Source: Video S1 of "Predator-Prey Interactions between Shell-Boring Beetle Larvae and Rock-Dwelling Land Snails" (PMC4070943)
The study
The authors examine how larvae of the beetle genus Drilus prey on Albinaria, rock-dwelling door snails with slender shells, in Greece. They combine shell surveys and field samples with laboratory observations of live larvae offered live snails.

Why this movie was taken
It is part of the laboratory description of larval behaviour. A larva of the undescribed species Drilus "L", from the Peloponnese, is inside the shell of its prey, Albinaria menelaus (spelled "meleaus" in the caption). The snail lies loose, not attached to rock. Single view in natural colour, with no stain or fluorescent marker; the first part is footage and the later part is made of stills, so time steps are uneven. A clock time is printed at lower right (11:14 AM in the first frame, 4:43 PM in the last); no date is shown, so the two may not fall on the same day. Scale bar 5 mm in the first frame.

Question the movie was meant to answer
What does the larva do once it is inside the prey shell, where on the shell does any change appear, and how long does each step take?

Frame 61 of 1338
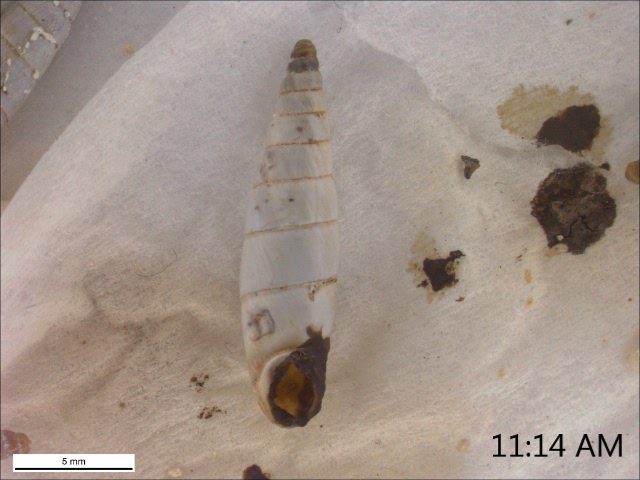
A Drilus larva is housed inside the shell of an Albinaria snail, which serves as both its food store and its shelter, and the movie's title says the larva is making an exit hole. The snail built a slender spire about 16 mm long, its whorls joined along the sutures and opening at a single aperture. In life a door snail withdraws up the spire and a sliding plate, the clausilium, narrows the way in behind it. Some Drilus larvae get past this defence through a hole bored in the shell wall; others enter by the aperture, as a larva of this species does with this prey in a companion clip. The question now is where and how fast the larva cuts its way out.

At 11:14 AM no larval body can be recognised and no open hole is evident in the wall that faces us, though the far side of the shell is hidden. Dark, crusted matter rims the aperture around an amber interior; it is probably prey residue or larval waste, and the dark, stained deposits on the paper nearby may have the same origin. These suggest that feeding is well advanced, though the frame cannot prove the snail is dead. On the last whorl, near the aperture, a roughly square outline about 1 mm across could be early wall damage, an old scar or an applied mark. Only change over time can tell which.

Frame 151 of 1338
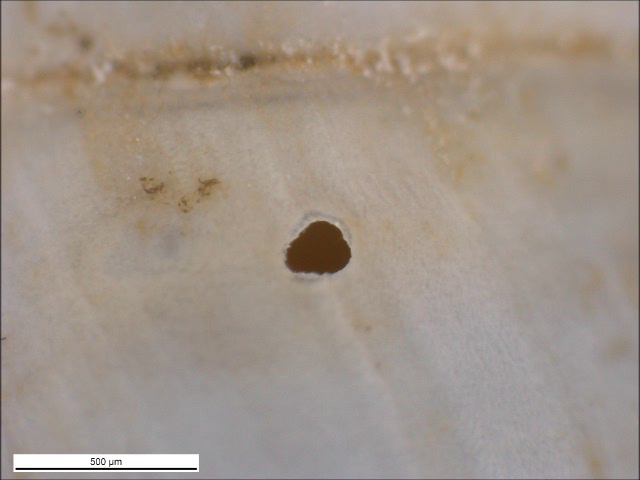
The shell wall now has a hole right through it, about 0.18 mm wide and roughly 0.5 mm from a suture. The larva probably made it from inside. The hole has a finely ragged edge and a pale rim where the surface looks freshly broken or thinned, while the surrounding wall is uncracked. This fits the wall being worn away locally until its last thin layer gave, by mandibles, by dissolving secretion or by both; the frame cannot tell which, or prove the direction of attack. In other work, Drilus entrance holes are bevelled by acid, while exit holes have sharp, upright edges cut by the mandibles [PMC12497399]. The uniform brown filling the hole may be larval cuticle pressed against it or simply the stained interior. The opening is far too small to be an exit, so it may be the start of a larger one.

This close view carries no clock yet, so it gives no duration. The hole may already have existed at 11:14: this part of the wall may then have faced away, and so small an opening would have been only a speck.

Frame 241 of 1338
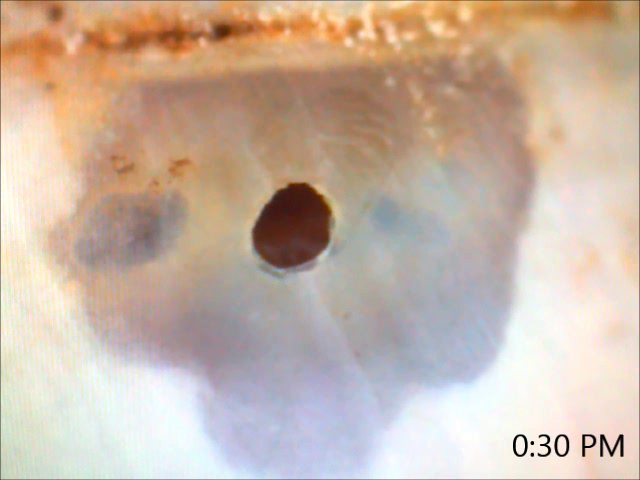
The larva is still enlarging the hole, which has gone from about 0.18 by 0.15 mm at 11:34 AM to about 0.21 by 0.22 mm at 0:30 PM (12:30), roughly 1.7 times the area in 56 minutes. The wall receded most on the side toward the suture, by nearly 0.05 mm, and about half as much on the opposite side and along one flank. The pale ledge that bordered the suture side at 11:34 is gone, as expected if the larva has cut that thinned lip away, and a ledge now stands out on the opposite side. With no cracks in sight, this fits continued removal of already thinned shell at the edge.

The surrounding wall, over about 1.2 mm, now stands out as a sharply bounded translucent patch. The shell there has probably been thinned from inside or soaked by fluid; the lobed margin suits fluid, which could carry a dissolving secretion. Its outline was faintly present earlier, and stronger image contrast exaggerates it, so its growth cannot be timed. Mandibles, chemistry or both remain possible, as no body part is recognisable.

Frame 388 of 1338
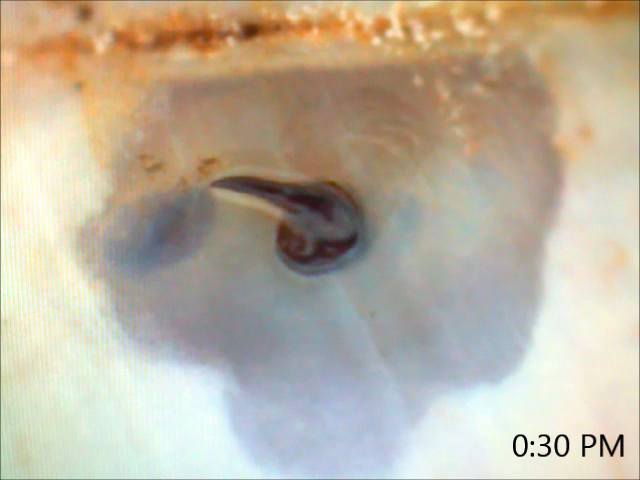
The larva is now working at the hole from inside, pushing a mandible out through it. The dark, unjointed, sickle-shaped structure tapering to a point fits a Drilus mandible far better than a leg. Glossy cuticle first moves behind the opening, then the tip emerges and lies across one side of the rim. It next appears against the suture-side rim and reaches out again, with about 0.4 mm exposed. All of this carries the same 0:30 PM label, so it looks like quick repeated strokes within slow enlargement.

Hooking the mandible over the thin edge would probably let the larva scrape or lever off small pieces as it draws back, giving the ragged rim. No piece visibly breaks away, and the hole is not measurably larger, so a softening secretion remains possible. Shifting dark shapes beside the hole are probably larval parts seen through the translucent wall, which supports real thinning or wetting there. This settles the side of the present work as internal.

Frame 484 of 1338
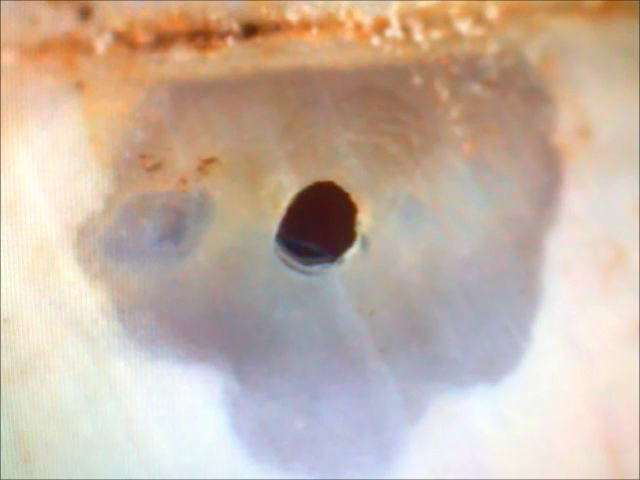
The larva completes the pull of this stroke: it draws the mandible back in stages, then takes it wholly inside. The length hooked beyond the rim roughly halves, from about 0.2 to 0.1 mm, then holds briefly before the tip disappears. The blade bears on the suture-side rim as it retreats, as expected if the larva is scraping or levering shell inward. Still, no chip comes free, and the opening remains roughly 0.23 by 0.25 mm, so each stroke probably removes very little.

Just after withdrawal, a greyish ring lines the hole; it could be soft mouthpart tissue or fluid. It then clears to a dark interior, exposing a finely toothed rim and a pale ledge on the side away from the suture. The dark oval beside the hole pales as the mandible leaves, which supports a larval part pressed against the translucent wall and moving with the head. Its outline stays put, however, so I should refine my earlier reading: some of that shape probably belongs to the wall itself, perhaps a locally thinner or wetter spot.

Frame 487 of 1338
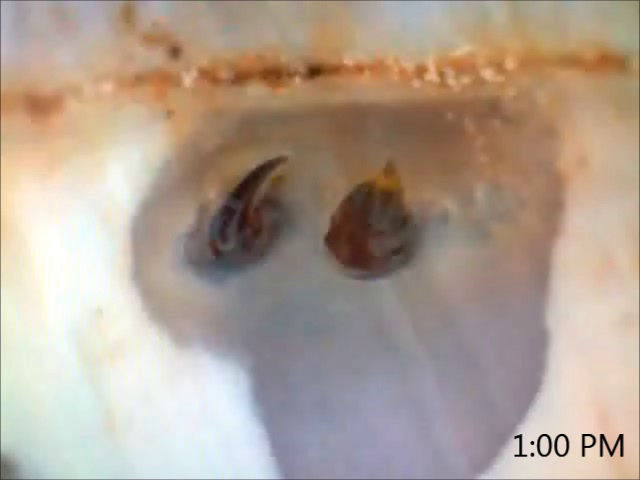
The larva has broken through at a second place, opening another hole about 0.4 mm from the first, at the same distance from the suture. It lies where the pale oval was at 12:30, so that oval was probably a spot already being thinned from inside. A dark, curved mandible now reaches out through the new hole toward the suture, with about 0.4 mm exposed, confirming work from within. The actual breakthrough falls in the cut between 12:30 and 1:00 PM, so it took at most 30 minutes if the clock runs through one day.

Larval parts also fill the first hole, now nearly 0.3 mm wide. The yellowish tips at both holes could be soft mouthparts or bristles. Perhaps each mandible of the pair works its own hole, but only one is clear here.

The translucent zone has spread: it bulges further beyond the new hole, and on the opposite flank it has filled the notch that gave it a lobed margin at 12:30. Such smooth outward growth suits fluid creeping through the wall, though thinning from inside could also advance this way. On the far side of the first hole, in line with both, grey mottled spots have become distinct, perhaps another place being worked from inside. A strip of wall still separates the holes, and enlarging both could merge them.

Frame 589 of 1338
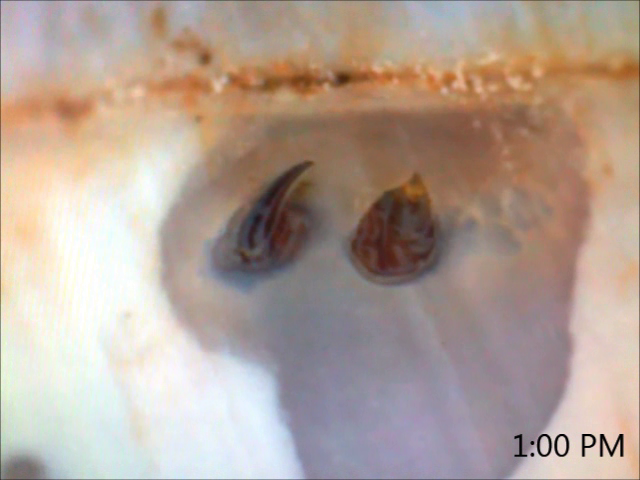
The larva is holding its stroke rather than completing it: the mandible stays hooked out through the second hole, with about 0.4 mm still exposed, and neither its reach nor its angle to the suture changes measurably. It may be bracing against the rim or resting between pulls. Holding still would also suit a secretion acting at the edge, but no fluid can be identified.

The larva is still active behind the wall. In the first hole, its glossy folds shift slightly against the rim, alternately covering and exposing a pale ledge on the side away from the suture. Soft-looking tissue at the mandible's base also changes outline a little. The yellowish tufts keep their place and pointed shape at both holes, so bristles beside the mouthparts now seem likelier than fluid.

Neither hole enlarges clearly and the strip between them remains intact, so cutting probably proceeds through many small efforts separated by pauses. The whole shell drifts slightly, but this cannot be credited to the larva's pull.

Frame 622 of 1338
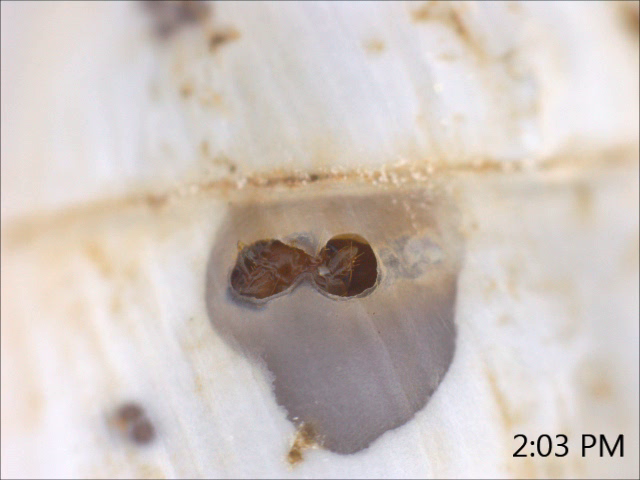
The larva has apparently cut through the strip between its two holes, making one figure-eight opening about 0.8 mm long and 0.3 mm across each lobe. Until the 1:00 PM footage ended, the mandible stayed hooked out and the strip was intact, so the joining took at most 63 minutes if the clock runs through one day. The larva therefore seems to start separate perforations along a line parallel to the suture and merge them, which needs less cutting than spreading a single hole.

Small points of shell remain at the narrow neck, as expected from scraping or biting along the rim, though no cut was filmed and softening could help. Brown larval cuticle now lies behind both lobes with no mandible reaching out. Fine golden hairs on it support bristles as the source of the earlier yellowish tufts.

The translucent patch keeps nearly the same outline while the holes widen inside it, so cutting appears confined to wall already altered. Its abrupt, grainy margin could mean a lost opaque layer or wetting.

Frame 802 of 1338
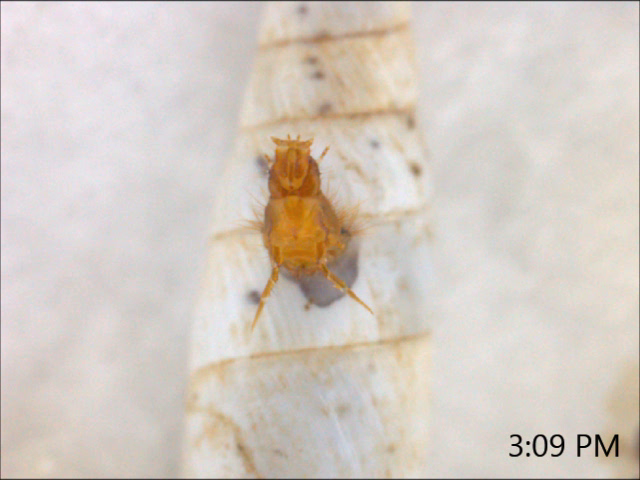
The larva is now coming out through the hole it cut, head first. At 2:03 PM only cuticle lay behind the opening. By 3:00 the whole head is outside, its pale neck membrane stretched through the gap, and by 3:09 the prothorax and one pair of legs are free. The long mouthpart plates and the leg bases face outward, so the larva emerges with its underside up, arched back over the shell.

The head is nearly 0.9 mm wide and the prothorax roughly 1.3 mm. At 3:00 both ends of the merged slot, about 0.8 mm apart, and the point of shell on its side away from the suture are still in view beside the neck and have not moved. The larva therefore did not lengthen the slot to get its head out; if it widened the opening after 2:03, it did so toward the suture, where its head hides the rim. The wider prothorax must then have been compressed. Blood pressure and body-wall contractions probably drive the squeeze, with the freed legs perhaps bracing next.

The far edge of the translucent patch is unchanged. From the first clocked hole at 11:34 to head emergence takes about 3.5 hours, if on one day. Whether the larva leaves fully remains open.

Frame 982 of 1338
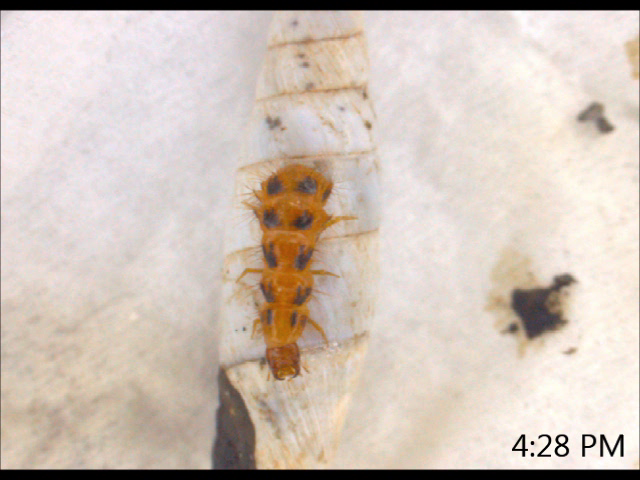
The larva has pulled its whole thorax and the front of its abdomen through the hole, and has turned from arching back over the shell to lying on it right side up. At 3:09 PM its underside faced outward and its head pointed toward the apex. By 4:19 it is twisted sideways with a second pair of legs free. By 4:28 its head points toward the aperture, its back with paired dark plates faces up, and all three leg pairs are spread over the shell.

Progress is uneven: about one more segment in the first 70 minutes, then several in nine. The turn probably lets the freed legs grip and pull, adding to blood pressure and body-wall contractions.

Roughly 5.5 mm is exposed, widest (nearly 2 mm) where the abdomen bends down near the cut. The rest is probably still inside, so exit is incomplete. The hidden rim leaves open how far the hole was widened or the body squeezed.

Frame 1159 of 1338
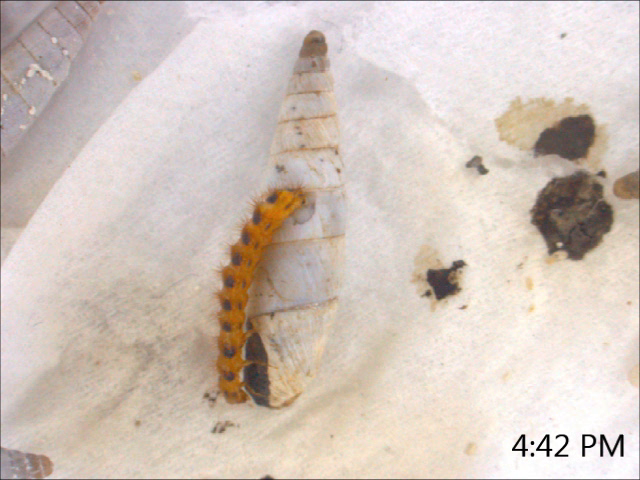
The larva has brought almost its whole body out of the shell, and its exit is speeding up. About 5.5 mm was exposed at 4:28 PM, roughly 7 mm at 4:38 and about 10 mm by 4:42, so it gained more in the last four minutes than in the ten before. The plate pairs agree: two abdominal segments were out at 4:28, five at 4:38 and eight at 4:42. With the broad front abdomen through, only narrower rear segments remained to pass, and the legs, now free to walk, probably pull harder.

Once outside, the abdominal segments spread the conical, bristly side projections that stand out clearly at 4:38; soft projections that fold back would let so wide a body use a narrow slot. By 4:42 the larva has swung off the shell's face, its head low beside the aperture and legs reaching across it. Its tapered tail end still meets the cut, either inside it or gripping the rim; snail-eating firefly larvae cling to shells with abdominal suckers [PMC10899286], and a comparable tail grip here is possible but not seen. Full departure is therefore not yet shown.

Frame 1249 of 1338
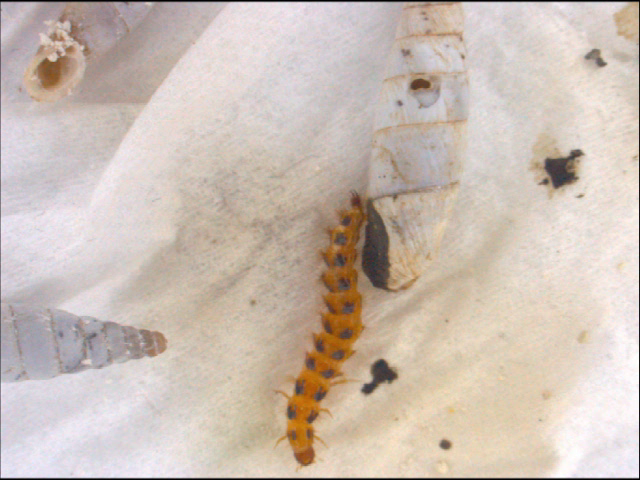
The larva has now left the shell completely and crawls head first onto the paper, its legs spread and its whole body, about 12 mm, exposed. The bristly tail tip lies beside the aperture, some 5 mm from the cut, so any tail grip there has been released. If this still falls before the final 4:43 PM stamp, that took about a minute.

The vacated hole is bean-shaped, about 0.9 by 0.45 mm and still about 0.2 mm short of the nearest suture. The larva, or the squeeze of its body, removed the point of shell on the suture side and deepened the slot that way, while the opposite point survives as the bean's notch; the slot hardly lengthened. Squeezing a soft body up to nearly 2 mm wide therefore did most of the work, which would help explain the slow start. Most of the translucent patch remains uncut.

The hole still looks brown, so the stained interior or leftovers probably gave some of the brown seen earlier. From this oblique side dark material seems to cover the aperture, but face-on at 11:14 it was a crust around an amber centre. Whether anything solid blocked that way out, and so explains why the larva cut its own exit, cannot be told.

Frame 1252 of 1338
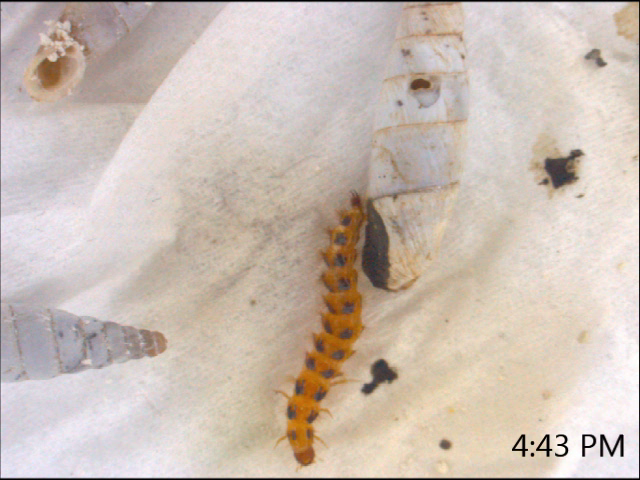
The larva shows no new movement: its posture, the tail tip beside the aperture and the vacated hole are all unchanged. This is the same still with its clock added, so it cannot tell us whether the larva paused or kept crawling.

The 4:43 PM stamp does settle the timing I left conditional. At 4:42 the tail end still met the cut, so the larva released any grip there and brought its tail down beside the aperture in less than two minutes. If the clock runs through one day, about 5 hours 9 minutes separate the first clocked perforation at 11:34 from complete departure. From the head first being seen outside at 3:00, emergence took about 1 hour 43 minutes, mostly spent getting the thorax and broad front abdomen through. Cutting and that early squeeze were therefore the slow steps, probably because of the hard wall and narrow slot, while the tapered rear followed quickly once the legs could pull.

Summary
The Drilus larva uses the snail's shell as a shelter and leaves by cutting its own exit from inside. A small hole is present by 11:34 AM and has grown to about 1.7 times its area by 12:30 PM, mostly toward the suture, when the larva hooks a sickle-shaped mandible out over the rim and draws it back. By 1:00 it has opened a second hole about 0.4 mm away, and by 2:03 the two have merged into a slot. All cutting lies within a translucent patch of wall that was probably thinned or wetted from inside.

The head is out by 3:00, and the prothorax with one pair of legs by 3:09. The larva then gains only about one segment in 70 minutes and begins to twist. Between 4:19 and 4:28 it finishes turning right side up and brings out several more. Once its legs can grip, the rest follows quickly, and by 4:43 the 12 mm larva is on the paper. Body-wall squeezing and blood pressure probably drive the slow phase.

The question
The movie answers clearly what the larva does and where, but only partly how long it takes. The larva perforates the wall from inside (frames 388–589) and leaves through the hole (802–1252). The hole lies beside a suture, two whorls above the last whorl. The square mark seen in frame 61 sits on the last whorl, so it is not the cut site.

If the clock runs through one day, 11:34 to 2:03 covers cutting from a small hole to a merged slot. The head emerges by 3:00, and departure is complete by 4:43, about 1 hour 43 minutes later. The start of cutting, the two breakthroughs and the merging were not filmed at a known time. Frame 61 shows mainly the apertural face, so it cannot date the first hole.

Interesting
1. The cuts stay inside a sharply bounded translucent patch. It spread between 12:30 and 1:00, filling a notch in its margin, then kept its outline while the holes widened. Drilus is known to thin shell with acid when entering, whereas its exit holes are described as mandible-cut without such dissolution [PMC12497399], so wetting, inner thinning and softening all remain possible here. Confidence is moderate that the wall was altered, low on the means. Electron microscopy of the inner surface could separate tooth marks from etching; pH dye and drying would test for secretion and wetting.

2. The larva opens two holes in line with the suture, then merges them. Mottled spots in the same line, on the other side of the first hole, never opened and may be a third place it worked. Lining up holes could save cutting, or simply reflect a mandible pair working side by side. The sequence is well supported, its purpose a guess. Continuous filming of several larvae, and mandible spacing compared with hole spacing, would test it.

3. A body nearly 2 mm wide left through a vacated hole of about 0.9 by 0.45 mm, close to the lower end of the 0.92–1.38 mm reported for Drilus exit holes [PMC12497399]. The slot was no longer when the head came out than an hour before, and about as long as the head is wide, so the larva may cut only what its head needs and compress the rest. Dark crust lay at the aperture, but around an amber centre, so a blocked door is only a guess at why it cut at all. Confidence is high for squeezing, low for a plug. Measuring hole and head widths, and clearing or sealing apertures, would test both.

